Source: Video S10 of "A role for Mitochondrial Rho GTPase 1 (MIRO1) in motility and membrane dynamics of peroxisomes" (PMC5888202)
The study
The authors ask how peroxisomes in cultured mammalian cells are linked to microtubule motor proteins, and whether motor forces and peroxisomal membrane proteins affect the movement, shape and number of peroxisomes. They use live-cell imaging, organelle tracking and a mathematical model.

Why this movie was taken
It follows peroxisomes in a living COS-7 cell (monkey kidney line) transfected with PEX11β-EGFP. PEX11β is a peroxisomal membrane protein involved in controlling peroxisome shape and number; here the cell makes extra PEX11β fused to EGFP, so green marks peroxisomes carrying the fusion protein. One channel, one panel; no untransfected control is shown. Imaged on a spinning disk confocal microscope at 37°C. Each time point is a stack of 9 planes (0.5 µm, 100 ms exposure each), taken in a continuous stream; how the planes were combined for display is not stated. 200 frames, played at 10× real speed; no clock is printed and the exact frame interval is not given. Scale bar 20 µm.

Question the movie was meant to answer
How do peroxisomes in a cell expressing PEX11β-EGFP behave over time, in shape, position and number?

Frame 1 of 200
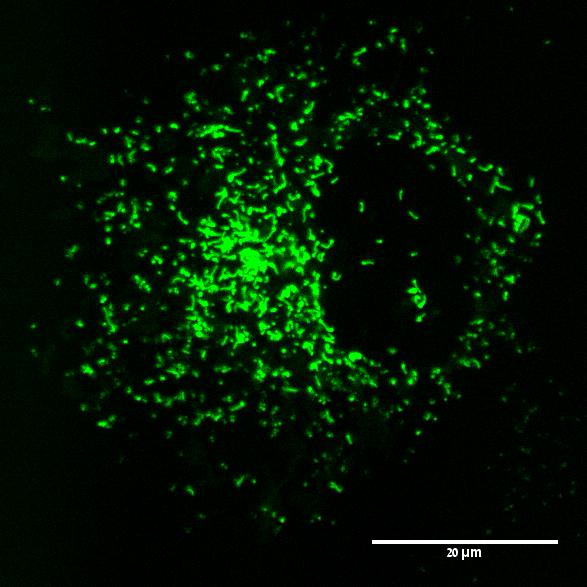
Peroxisomes are single-membrane organelles that oxidise fatty acids and break down hydrogen peroxide. In mammalian cells, kinesin and dynein carry a minority of them over long distances along microtubules, while most jiggle locally. Peroxisomes multiply by growth and division: PEX11β helps bend and extend the membrane into a tubule, which constricts and is cut by the DRP1 machinery, recruited through MFF and FIS1. Extra PEX11β is known to drive elongation first and a rise in number later, over hours. The movie probes how such peroxisomes move and change shape over a much shorter time, when motor pulling might also stretch or divide them.

At the start, this cell holds hundreds of PEX11β-EGFP-positive peroxisomes in mixed shapes: round bodies, short rods and some curved tubules 2–3 µm long. This fits a population partway through elongation and division, though a single frame cannot show whether a rod is growing or about to divide. The peroxisomes crowd beside the nucleus, the large, nearly empty oval, probably around the centrosome where microtubules converge, and thin out toward the periphery. The few over the nucleus probably lie above or below it. In the densest cluster, touching organelles cannot be told from continuous ones.

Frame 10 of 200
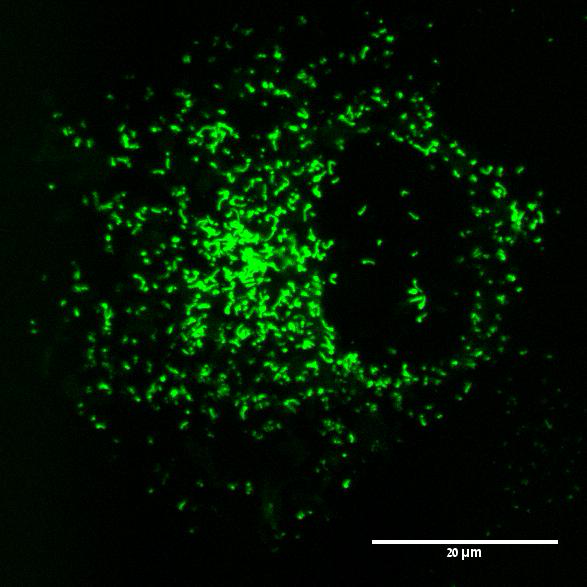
The peroxisomes stay mostly where their neighbourhood holds them, but how tightly depends on location. Nine stacks of 0.9 s or more put this interval at roughly 10 s. In that time the peroxisomes in the thin outer cytoplasm have rearranged so much that few can be matched one to one, while the dense juxtanuclear cluster keeps its outline. The few over the nucleus shift by less than about 1 µm, and a couple of rods there pivot in place, which looks more like local jiggling or tethering than transport. In other cells, ER contacts through ACBD5 and VAPB restrain peroxisomes, so tethers could contribute here.

The outer movement probably combines motor pulling with bending microtubules and cytoplasmic motion; without continuous tracks these cannot be separated. A curved tubule beside the cluster keeps its length and bend throughout, so its elongation is not a momentary stretch. No division can be made out, and overall abundance looks unchanged.

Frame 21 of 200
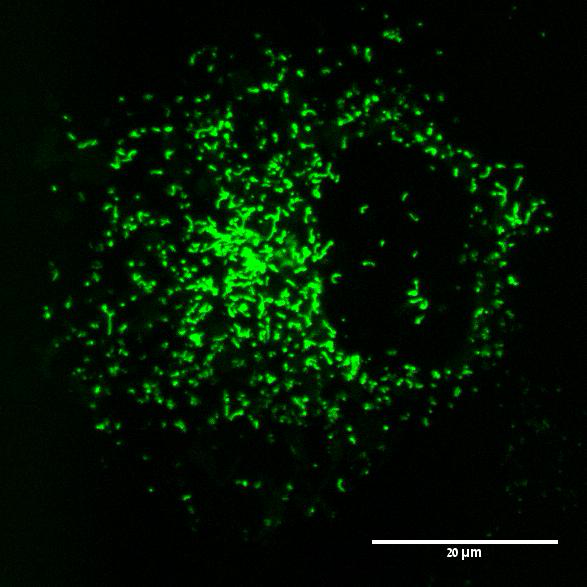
The peroxisomes keep reshuffling within their regions without net movement toward or away from the nucleus, which suggests opposing motor pulls and local tethering roughly balance over this further ~10 s. Beside the nucleus the dense core persists, and the curved tubule next to it still holds its length and bend, so that elongation is a stable membrane shape. Peroxisomes over the nucleus again stay within about 1 µm, pivoting slightly.

On the far side of the nucleus, a tight clump loosens into separate rods. This makes more organelles countable without requiring division. In the outer cytoplasm opposite, a round peroxisome and a thin tubule of 2–2.5 µm line up end to end, looking like one body with a tail, about 3 µm in all. PEX11β is known to draw such tubules from a globular body, but at the start of the movie these two lay in the same place with a gap between them, so contact between neighbours is likelier than new growth. The tubule itself has been held there throughout. No scission can be identified, and overall abundance appears unchanged.

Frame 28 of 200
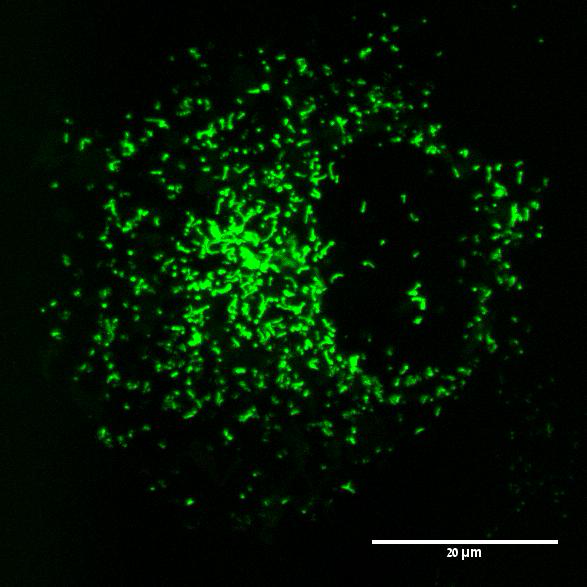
The elongated peroxisomes behave as stable membrane tubules that the cytoskeleton bends and repositions, over roughly 7 s. In the outer cytoplasm, the round body parts from the thin tubule at the start and stays a micrometre or so away. They had been separate before they touched, so this is two neighbours losing contact rather than a division; mammalian peroxisomes are not known to fuse (PMC9377713). The tubule, close to 3 µm long, stays straight in the same place while its neighbours reshuffle. In the last two seconds its far end curls and other peroxisomes crowd across it, so its outline becomes hard to read, but it has neither left nor visibly broken up. A local tether with a pull or a bending microtubule acting on one end could curl it this way.

Beyond the nucleus, the loosened rods stay close together, with some touching again, so the earlier separation was probably rearrangement rather than multiplication. Peroxisomes over the nucleus still pivot in place, one rod swinging upright, consistent with tethering or confinement. The juxtanuclear core and its adjacent curved tubule persist, and peroxisome abundance shows no clear change.

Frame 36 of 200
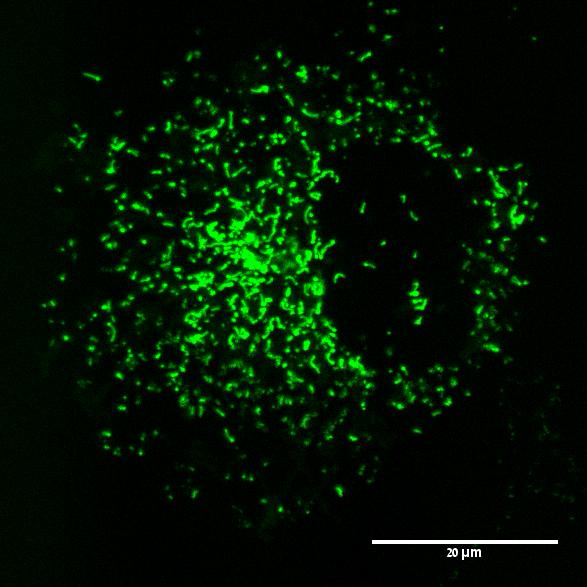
One elongated peroxisome now makes a directed run, the clearest sign so far of motor-driven transport. A rod about 2 µm long emerges from the outer cytoplasm on the side away from the nucleus and moves nearly 6 µm toward the cell edge in about 5 s, reaching close to 2 µm/s by the estimated frame time and slowing at the end. Its thin end leads and its brighter body trails, as expected if a motor pulls on the tip. Speed and persistence fit processive travel on a microtubule; if plus ends point outward here, kinesin is the likely motor. The rod turns as it goes, perhaps following a curved track, but keeps a length near 2.2 µm for most of the run, so pulling moves the whole organelle without lasting stretch. A dim spot lies just behind it midway, but a similar spot sat near its path beforehand, so it need not have been shed.

Most other peroxisomes still only reshuffle locally. Those over the nucleus barely shift, and the juxtanuclear core and its adjacent curved tubule persist. Several rods and loops around the core appear or vanish, most simply through crossing and overlap, and overall abundance looks unchanged.

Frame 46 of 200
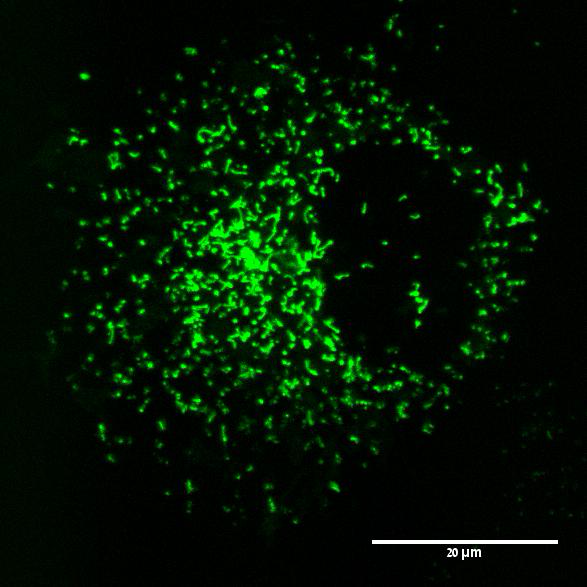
The peroxisomal tubules prove flexible here, changing shape without dividing over roughly 10 s. The rod that ran to the outer cytoplasm creeps outward by about another 1.5 µm over 6 s, still extended to nearly 2.5 µm with its thin end leading. In the last few seconds the thin end collapses, and the rod backs up by less than 1 µm and becomes a compact, bright body about half as long. No separate fragment is visible and its total PEX11β-EGFP signal is unchanged, so no membrane was lost. The tubule may have recoiled or folded after a pulling force or attachment was released, but tilting end-on would look the same, so this does not establish that motor tension was holding it long.

At the nuclear margin, a hooked peroxisome opens into a nearly straight rod while staying in place, and one over the nucleus swings sideways. Bending and pivoting without travel suggest local pulls on a membrane still confined or tethered. Elsewhere peroxisomes reshuffle around the persistent juxtanuclear core; ring-like and looped arrangements there could be single tubules or several overlapping organelles. No scission can be identified, and abundance shows no clear change.

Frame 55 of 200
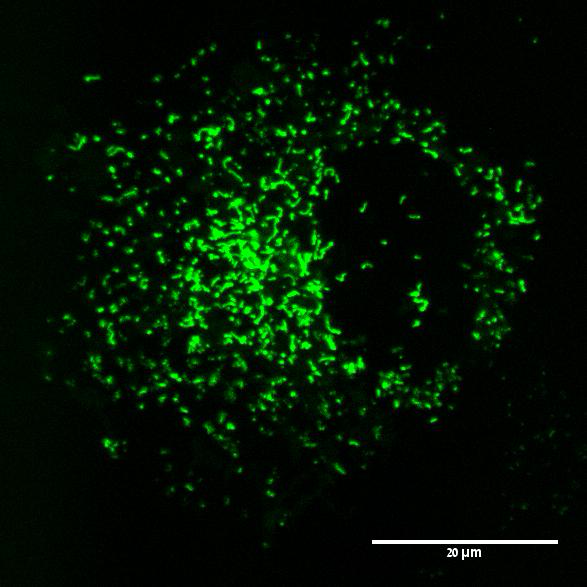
An outlying peroxisome shortens and lengthens reversibly, behaving as one flexible membrane. The compact body near the cell edge, the earlier runner, extends again within about 2 s to nearly 2 µm and mostly stays a bright body with a thin tail. The tail now points back toward the cell interior, whereas during the run the thin end led outward. Its total signal stays the same, so its shortening was not scission. A motor pulling the other way could draw out such a tail, but the whole rod may also have swung round through the depth of the cell.

Around the far and lower nuclear margins, peroxisomes strung out in small rods regroup into looser clumps of fine spots with gaps between them. Bending microtubules or shared cytoplasmic movement could gather neighbours this way; smaller, dimmer spots alone do not show division.

Over the nucleus, peroxisomes remain almost fixed, and one rod at the edge only turns or shortens in place. The dense core and adjacent curved tubule persist, so confinement there still holds. Abundance shows no clear change over roughly 9 s.

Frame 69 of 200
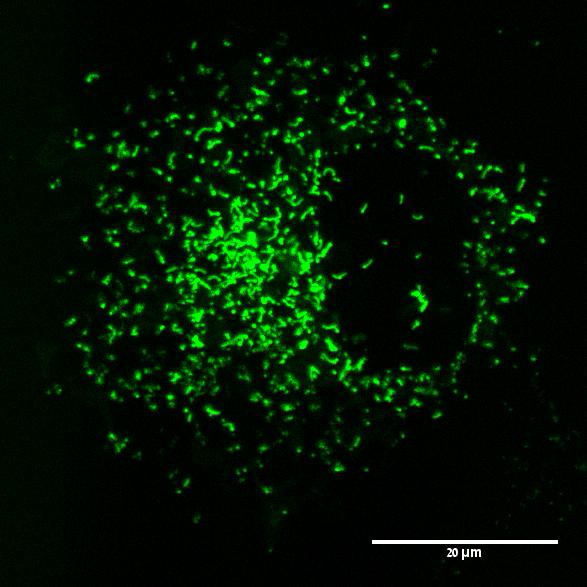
The peroxisomal membranes keep bending and regrouping without lasting change over roughly 13 s, as expected if local pulls act on tethered organelles. The likely runner near the cell edge stays within about 1 µm, shortening, extending again for several seconds and ending as a compact hook. It has therefore been held locally since its run; repeated flexing or tilting explains this better than scission.

Along the far and lower nuclear margins, the clumps of fine spots open out into separate short rods. This weakens division as the source of those spots; crowding is likelier, and movement during each stack could also break up a rod's image. Beside the nucleus, a ring-like arrangement opens into separate-looking rods within seconds, so it was probably several overlapping peroxisomes.

Over the nucleus, peroxisomes barely travel, although one rod bows and a hooked one straightens. The juxtanuclear core and its curved tubule persist. No scission can be traced, and abundance shows no clear change.

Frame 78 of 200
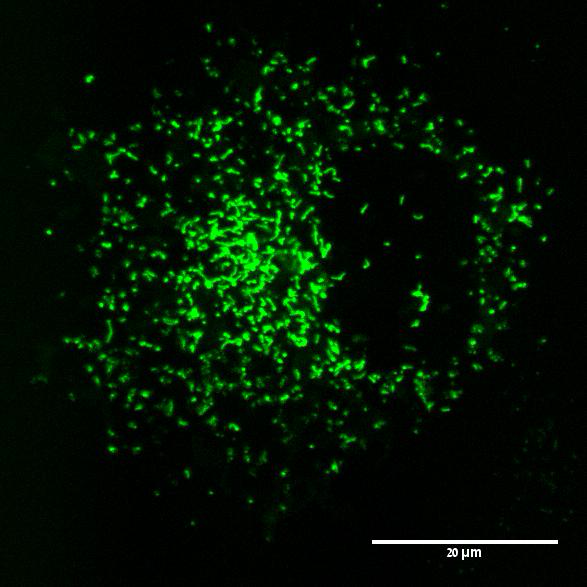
The peroxisomes keep switching between extended and compact appearances while staying in their neighbourhoods, over roughly 8 s, so the short-term balance of pulling and restraint still holds. The runner near the cell edge goes from a hook through a brief extended form to one compact bright body, with almost no travel, no fragment beside it and no loss of signal. That repeats its earlier cycle, favouring folding or tilting over scission.

Along the lower and far nuclear margins, short rods gather again into clumps of finer, dimmer spots, again pointing to regrouping or blur rather than multiplication. At the nuclear edge beside the core, a straight rod of about 2 µm and a small hooked neighbour, separate for the first seconds, come to touch at one end and form a narrow V. They are most simply two peroxisomes in contact; mammalian peroxisomes are not known to fuse (PMC9377713). In the outer cytoplasm, the thin tubule held in the same place since the start of the movie is again plain as a curved rod of about 2.5 µm, showing that elongated membranes can stay stable there too.

Peroxisomes over the nucleus barely travel. No scission can be traced, and abundance shows no clear change.

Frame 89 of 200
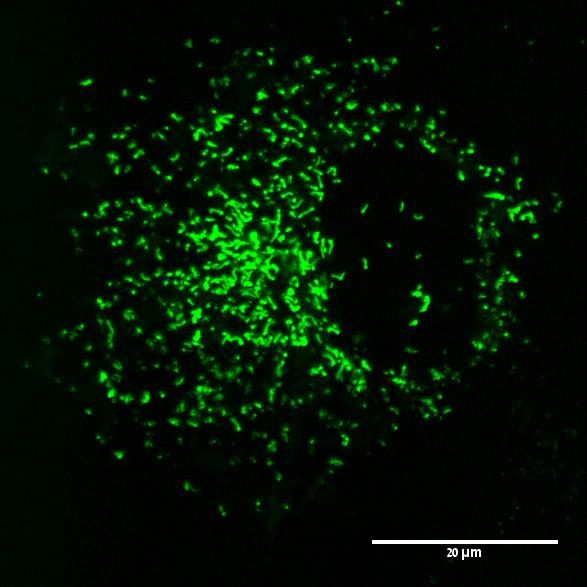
Anchored and mobile peroxisomes sit side by side here, so restraint seems to act organelle by organelle rather than on whole regions. The curved rod of about 2.5 µm in the outer cytoplasm stays in place for this further ~10 s, bending and straightening slightly while nearly all its neighbours rearrange. An ER tether or a stalled attachment to a microtubule could hold it. Its lasting length shows again that elongation here does not depend on travel.

Below the juxtanuclear core, several small peroxisomes come to form a file about 5 µm long, pointing away from the core, in the last few seconds. They probably share a microtubule or bundle, though chance alignment is possible and one fragmenting tubule is not shown.

The V at the nuclear edge closes into a loop-like shape, then becomes two nearly parallel strands, as expected of two neighbouring peroxisomes that had only been touching. The runner stays put and extends moderately again. Peroxisomes over the nucleus barely travel; no scission or clear change in abundance is visible.

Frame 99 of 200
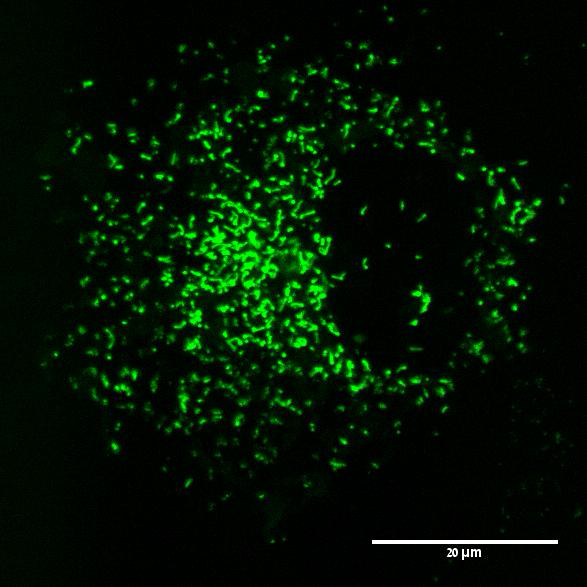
Some peroxisomal membrane near the juxtanuclear core seems to be drawn out into thin strands and then to retract. Just outside the core, on the side away from the nucleus, a bright body shows a fine tail within the first few seconds. It becomes compact midway, shows a tail again (about 4–5 µm including the body), then ends compact with no trail of fragments. A motor gripping and releasing a PEX11β-rich membrane could produce this without division. A thin peroxisome gliding past, or several aligned within one stack, could look similar.

The file below the core has dispersed, so its alignment was transient, while rods now string out along the core's opposite flank, perhaps along another microtubule bundle. In the outer cytoplasm, the curved rod still holds its place and flexes, and the likely runner stays put, so local restraint persists for another ~10 s. The two strands at the nuclear edge again form a narrow loop. Over the nucleus, one rod pivots while others barely move. Neither scission nor a clear change in abundance is visible.

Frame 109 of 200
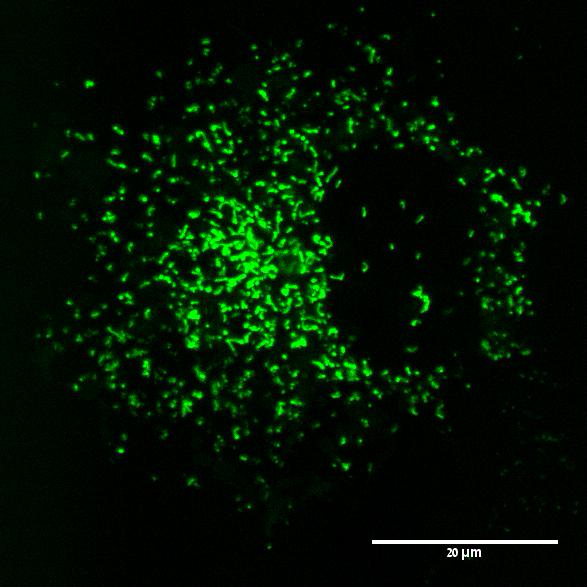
Files of peroxisomes form and dissolve within seconds, so these alignments look like temporary sharing of tracks or bending of the cytoskeleton rather than lasting tubules. The rods along the core's nucleus-opposite flank first line up into an almost continuous strand about 5 µm long, then scatter by mid-interval. Later, small peroxisomes briefly form a file of similar length in the outer cytoplasm, and by the end another wavy chain leads into the core. Chance alignment and blur within a stack remain possible, and none of these files shows one tubule breaking up.

The curved outer rod stays in place, but straightens and swings to an oblique angle over ~10 s. Pivoting without travel fits a local tether with force acting elsewhere on the membrane, although a bending microtubule could also turn it. The likely runner remains confined and ends compact, while peroxisomes over the nucleus barely shift. No scission can be traced, and abundance shows no clear change.

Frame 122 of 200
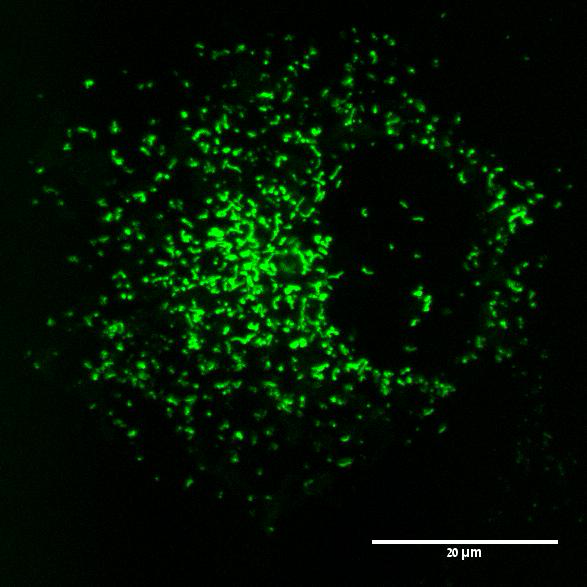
Peroxisomes beside the nucleus briefly align into thin strands while their neighbourhoods hold, probably because motors or moving microtubules pull on locally confined membranes. Just below the core, at the nuclear margin, short rods and loops rearrange over about 12 s. In the last few seconds they form two nearly parallel strands, the clearer one about 3 µm long and beaded. These could be drawn-out PEX11β-rich tubules or several peroxisomes sharing a track.

Over the nucleus, one rod pivots in place and others barely move. A hook-shaped form there shows a dip in signal between its upper and lower parts. This resembles a constriction, but the same two parts could be told apart in the first frames and have only leaned against each other since, with a nearly constant share of the signal. They are most simply two neighbouring peroxisomes whose contact varies, not one that is dividing.

The runner extends and then compacts again without leaving its place, repeating its reversible cycle with no loss of signal. Overall abundance shows no clear change.

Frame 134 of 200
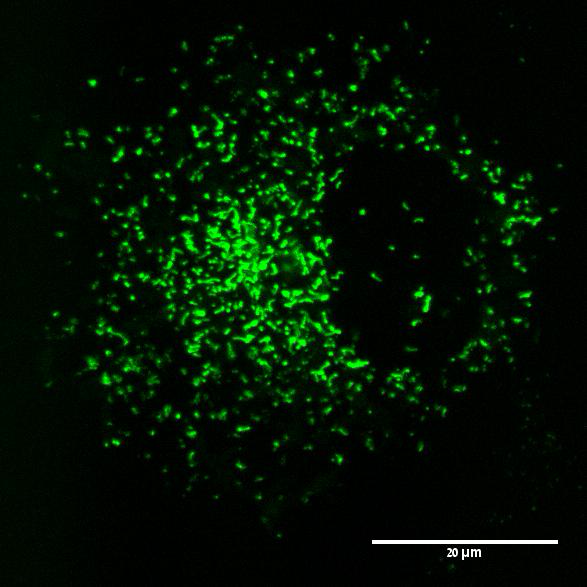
An elongated peroxisome just below the juxtanuclear core changes length or shape reversibly over roughly 12 s, again arguing that a long form need not lead straight to scission. It begins as a wavy tubule of about 2 µm, appears mid-interval as a hook of roughly 4 µm, and ends as a short rod. A motor pulling on a held membrane, then letting go, could do this; so could a neighbour overlapping its tip. The long curved tubule beside the core turns wavier and looks knobbly without coming apart.

The clearer strand at the nuclear margin lasts about 4 s before falling into short pieces, and rods lying crosswise then replace it. In the outer cytoplasm, a curved strand of about 3 µm emerges from a crowd in the final few seconds. It lies where the thin tubule has been held since the start, so it is probably that tubule, hidden for a time by neighbours.

Over the nucleus, the two neighbouring bodies remain side by side. One rod shifts about 1 µm while most others barely move. The runner ends compact and confined, and abundance shows no clear change.

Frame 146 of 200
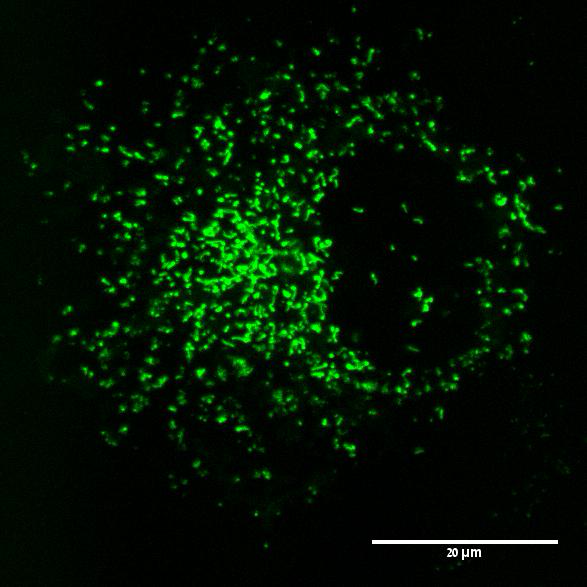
The runner near the cell edge now appears to divide, the clearest scission of the movie. After a few seconds as one compact body, it puts out a dim tail, forming a body and tail of about 2.3 µm for three or four seconds; the dim part then stands apart and by the end of the interval lies over 2 µm away. Before this the body's total PEX11β-EGFP signal had been steady for about 100 s. Afterwards it holds roughly 60% and the smaller piece about the remainder, so membrane was shared between two organelles rather than tilted out of view. Tail growth, then a cut, fits the asymmetric division known for PEX11β, although DRP1 is not imaged and two peroxisomes tightly attached since the run cannot be excluded.

Over the nucleus, a round body lengthens within a second or two to a rod of about 1.3 µm at nearly the same spot with no gain in signal, so it tilted or unfolded rather than grew. The two neighbouring bodies there stay side by side.

At the nuclear margin, strands give way to overlapping loops. The thin outer tubule probably still flexes in place. Beyond the nucleus, rods end aligned as a strand nearly 5 µm long. Overall abundance shows no clear change.

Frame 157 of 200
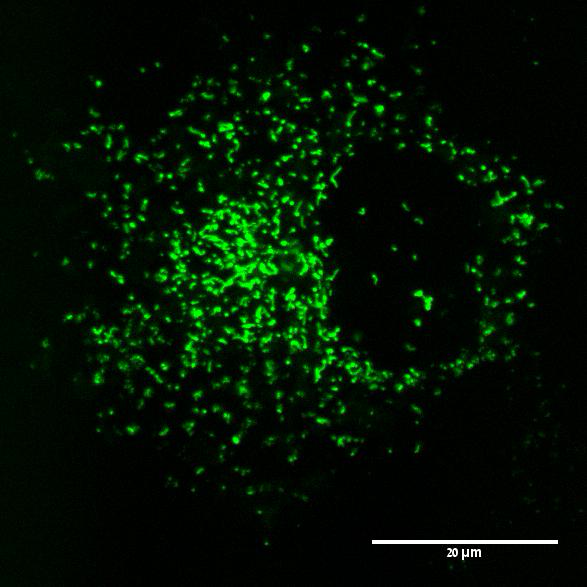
The split of the runner holds. Its remaining body stays small, round and nearly fixed near the cell edge for a further ~10 s with about 60% of its former signal, while the smaller, dimmer piece moves about 2–3 µm away among neighbours and does not rejoin it. One daughter held and the other mobile would fit a tether or track attachment kept by only one of them.

Over the nucleus, the two neighbouring bodies lean together into a hook-like outline, as they have before, which is contact rather than a rejoined membrane. Two rods nearby become compact at almost the same spots, fitting tilting or folding of locally held membranes.

Beyond the nucleus, the nearly 5 µm strand quickly loses its alignment and its members end as a clump and short rods, so it was probably several peroxisomes sharing a track. A ring-like neighbour is replaced by a forked rod, which could be an unfolded tubule or overlapping organelles. In the lower outer cytoplasm, peroxisomes bunch late into a clump and then loosen into fine spots, more like regrouping or blur than multiplication. The juxtanuclear core persists, and overall abundance shows no clear change.

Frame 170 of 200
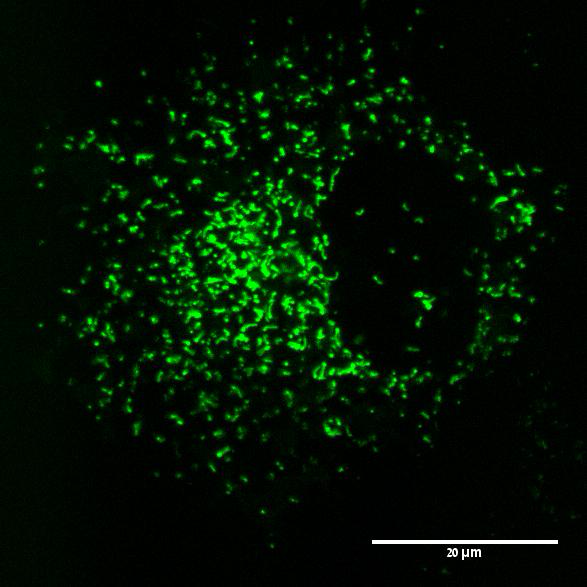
A peroxisome lying over the nuclear edge meets a strand at the core's margin, and together they look like one long hooked tubule, over roughly 12 s. The rod, present over the nuclear edge from early in the movie, bends its outer end into a hook while its inner end shifts about 1 µm to the margin. There it touches thin rods that have lined up along the margin into a nearly straight strand. The joined outline reaches about 4 µm and lasts to the end. Because the parts can be followed separately until they meet, contact explains the shape better than a motor drawing out one membrane. The rod's own bending still shows a flexible membrane, pulled or pivoted while held locally.

Over the nucleus, the two neighbouring bodies stay in contact. The compact body below them becomes a short rod in place, again fitting tilting. Fine peroxisomes briefly string along the far lower nuclear margin and then partly disperse. Ring-like forms appear below the core, either curled tubules or neighbours. The runner's remaining body stays compact and fixed, and abundance shows no clear change.

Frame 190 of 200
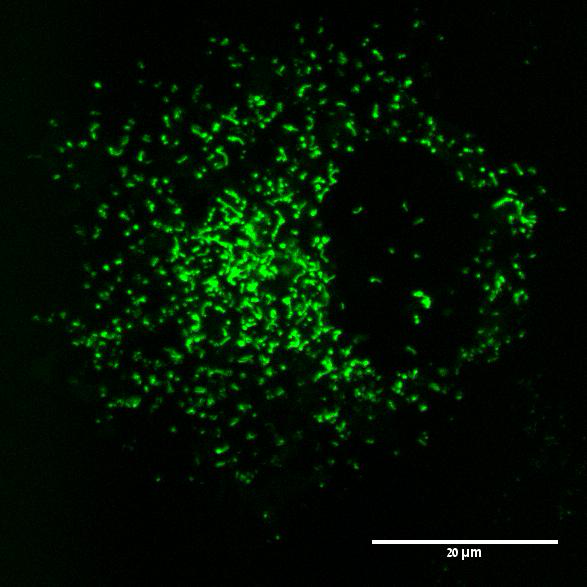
The peroxisome at the nuclear edge of the core straightens, then shortens in place, while the strand it touched drops away from it. For most of these ~19 s it juts over the nucleus as a gently curved rod; in the last few seconds it becomes a short, forked-looking form close to the margin. Folding, tilting or a released pull could all do this. A small spot moves about 1.5 µm along the margin within a second at about that time and then stops over the nuclear edge. It seems to come from the crowded margin and cannot be traced to the rod, so it does not show scission.

Along the core's upper flank, rods straighten late into nearly parallel strands of 2–3 µm, while the curved tubule beside them persists. Outside the core, peroxisomes form a file pointing toward it for several seconds, then scatter, again fitting temporarily shared tracks. The ring-like form below the core gives way to a clump, so it was not a lasting shape.

Over the nucleus, the two touching bodies stay together and a neighbouring rod pivots in place. The runner's remaining body stays compact, confined and no brighter, and abundance shows no clear change.

